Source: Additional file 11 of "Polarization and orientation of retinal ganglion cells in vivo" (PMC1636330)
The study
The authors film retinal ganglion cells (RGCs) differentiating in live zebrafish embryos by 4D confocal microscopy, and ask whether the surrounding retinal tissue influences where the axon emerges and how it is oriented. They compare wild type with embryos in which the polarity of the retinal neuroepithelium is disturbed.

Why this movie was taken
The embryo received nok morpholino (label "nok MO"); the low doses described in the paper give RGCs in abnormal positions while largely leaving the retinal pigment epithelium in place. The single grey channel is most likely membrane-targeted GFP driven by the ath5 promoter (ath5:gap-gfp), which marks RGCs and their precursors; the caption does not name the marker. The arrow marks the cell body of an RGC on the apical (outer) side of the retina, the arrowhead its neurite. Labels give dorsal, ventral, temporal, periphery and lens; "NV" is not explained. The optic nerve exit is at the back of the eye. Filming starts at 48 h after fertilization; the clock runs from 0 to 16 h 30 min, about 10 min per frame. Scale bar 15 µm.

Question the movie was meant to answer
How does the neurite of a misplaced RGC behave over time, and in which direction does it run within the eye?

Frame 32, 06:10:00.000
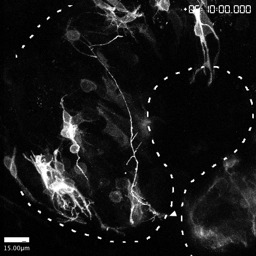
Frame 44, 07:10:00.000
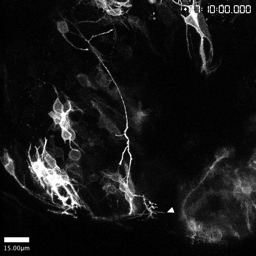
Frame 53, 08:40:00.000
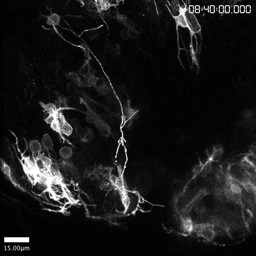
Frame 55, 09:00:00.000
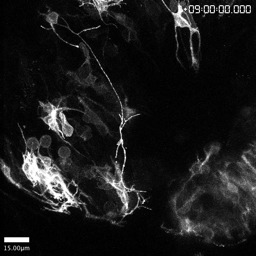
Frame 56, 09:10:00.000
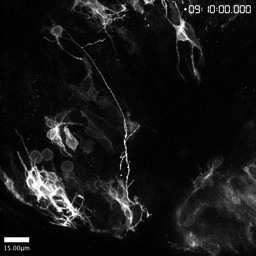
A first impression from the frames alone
The growth cone parks at the ventral margin for about 11 hours while its filopodia stay active. Seen: the tip reaches the outlined ventral edge by about 5:10 and makes no clear net advance by 16:30. Filopodia repeatedly enter the gap and are withdrawn within 10-20 minutes. Known: wild-type RGC axons normally go on to the optic nerve exit at the back of the eye. Inference: the tip can still protrude but is held at a choice point, perhaps by a missing exit cue or missing pioneer axons. This separates correct inward-ventral steering from failed exit. Growth in depth or photodamage could also produce it.

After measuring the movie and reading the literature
A misrouted axon stops and folds back
In one fish eye with misplaced nerve cells, one axon that had been growing steadily reached the lower rim of the eye beside a gap, made no further headway in the flat image for about 11 hours and seemed to bend back along the rim, while still sending out thin, short-lived feelers.

A retinal ganglion cell on the wrong side of a nok-morphant retina sends a long axon across the eye toward the lower rim. The first reader saw its tip park there for 11 hours with active filopodia. The pixels support half of that, for one axon in one embryo, in a flat projection. Growth in depth could not be tested, and no dose-matched control exists.

The stop is real in projection. After correcting three stage jumps, the tip advanced about 29 um in 5.2 h, nearly 20 um of it in the final 1.7 h, then held within about 1 um at the points sampled to 6:30. It is not a plain park. From about 7 h the growth-cone arbor is replaced by a curved process around a dark, cell-sized profile. This drops back 16 um from the gap by 9:10 and meets fibres on the ventral rim. Soma drift against the registration is equally large, so the fold-back rests mainly on the change of shape. Path length then varies between about 16 and 34 um, at times longer than on arrival, so short-lived regrowth along the rim does occur.

Filopodia are brief and fade: 10 excursions of one or two frames; in the later, stricter count 6 runs, one of four frames, none after frame 83. Mean reach falls from 9.3 to 3.1 um and tip motility about halves, as shaft motility also declines. The temporal bundle stays active from frame 56 on, so general decline alone is unlikely but not excluded.

The likeliest reading is a misrouted axon that ran out of usable path and folded onto local tissue. That the gap is the choroid fissure is inferred from labels. Two rivals remain open: growth in depth, and loss of identity from about frame 55, where the tip overlaps other labelled cells; the authors' arrowhead stops after about 7:20.

The other movies do not settle it: 0 of 5 show such a stall, none matched. In the nok mutant, ectopic axons join the optic nerve. In the Slit1b movie a thin process appears to span a similar gap.

The paper uses this movie for one statement: such axons grow aberrantly, often toward the periphery. It also reports a has neurite that turns back and nok neurites running peripherally. Failed exit is known from zebrafish rb1 mutants, mouse Dcc loss and Six3 deficiency. Missing cue or missing pioneers is speculation here, and 'correct inward-ventral steering' contradicts the authors' reading. What is left as new is the timed stop and fold-back of one axon. A z trace from the original stacks would decide it.

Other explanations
1. Growth in depth: about 25%. For: single view of stacks usually about 100 um thick, and the nerve exit is at the back of the eye, so axial growth would be foreshortened; in S3 axons crowd in projection near a similar gap. Against: the tip stays resolvable and folds back laterally, with no shaft visible beyond it; weak, since a deep segment may lie outside the stack. Not excluded.
2. Tracking or identity error: about 15%. For: from f55 the tip overlaps other GFP cells and rim fibres, so the late hook and its length changes (f68-99) may belong partly to a neighbour; the authors' arrowhead ends after about 7:20 (f45). Against: the arc can be followed frame by frame f43-54.
3. Photodamage or general decline as sole cause: about 5%. For: tip reach, tip motility and shaft motility all fall. Against: advance stops while tip motility is high, and the temporal bundle stays active to the end. No dose-matched control.
4. Stage jumps or splice: excluded as sole cause; jumps measured and corrected.
5. Missing pioneers or missing netrin/other exit cue: a cause, not an alternative to the stop; has precedent, untested here.

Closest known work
NEAREST: PMC1636330, the source paper (opened in passages): the same preparation; reports peripheral misgrowth and, in has, a neurite that turns back. Left as new: only the timed stop at the ventral rim and the fold-back of this one morphant axon.
PMC3510048 (opened in passages): zebrafish rb1 mutants; later-born RGC axons initially fail to exit and run aberrantly in the retina; cites that without early pioneers later axons fail to exit. Same: failed exit; differs: gene, and no live dwell in the passages read.
PMC7062470 (opened in passages): mouse eye-specific Dcc loss; axons stall at the optic disc, others enter the subretinal space. Differs: fixed mouse tissue, disc rather than rim.
PMC4731751 (opened in passages): zebrafish Six3 deficiency; axons misrouted and failing to exit; fixed embryos.
PMC11182120 (opened in passages): review; axon growth alternates advances and pauses, and growth cones stall on less adhesive substrate.
PMC3087191 (opened, one passage returned): laminin contact orients axon emergence; stalling not addressed there.

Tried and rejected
Small-window phase correlation mis-registered the f29>30 jump; replaced by a larger window. Motility in a fixed box fell strongly (8.6 to 2.4) but the arbor drifted out of it; a moving box gave a milder fall to a plateau. Leftward shrinkage of raw reach partly reflects eye drift and was not used as retraction by itself. The temporal-bundle control is valid only from f56. The clock '05:50' supplied for frame 30 is a misreading: the image shows 04:50, so there is no time gap. S7 was examined for a matched pause before joining the nerve, but its signal is too sparse there to time one.

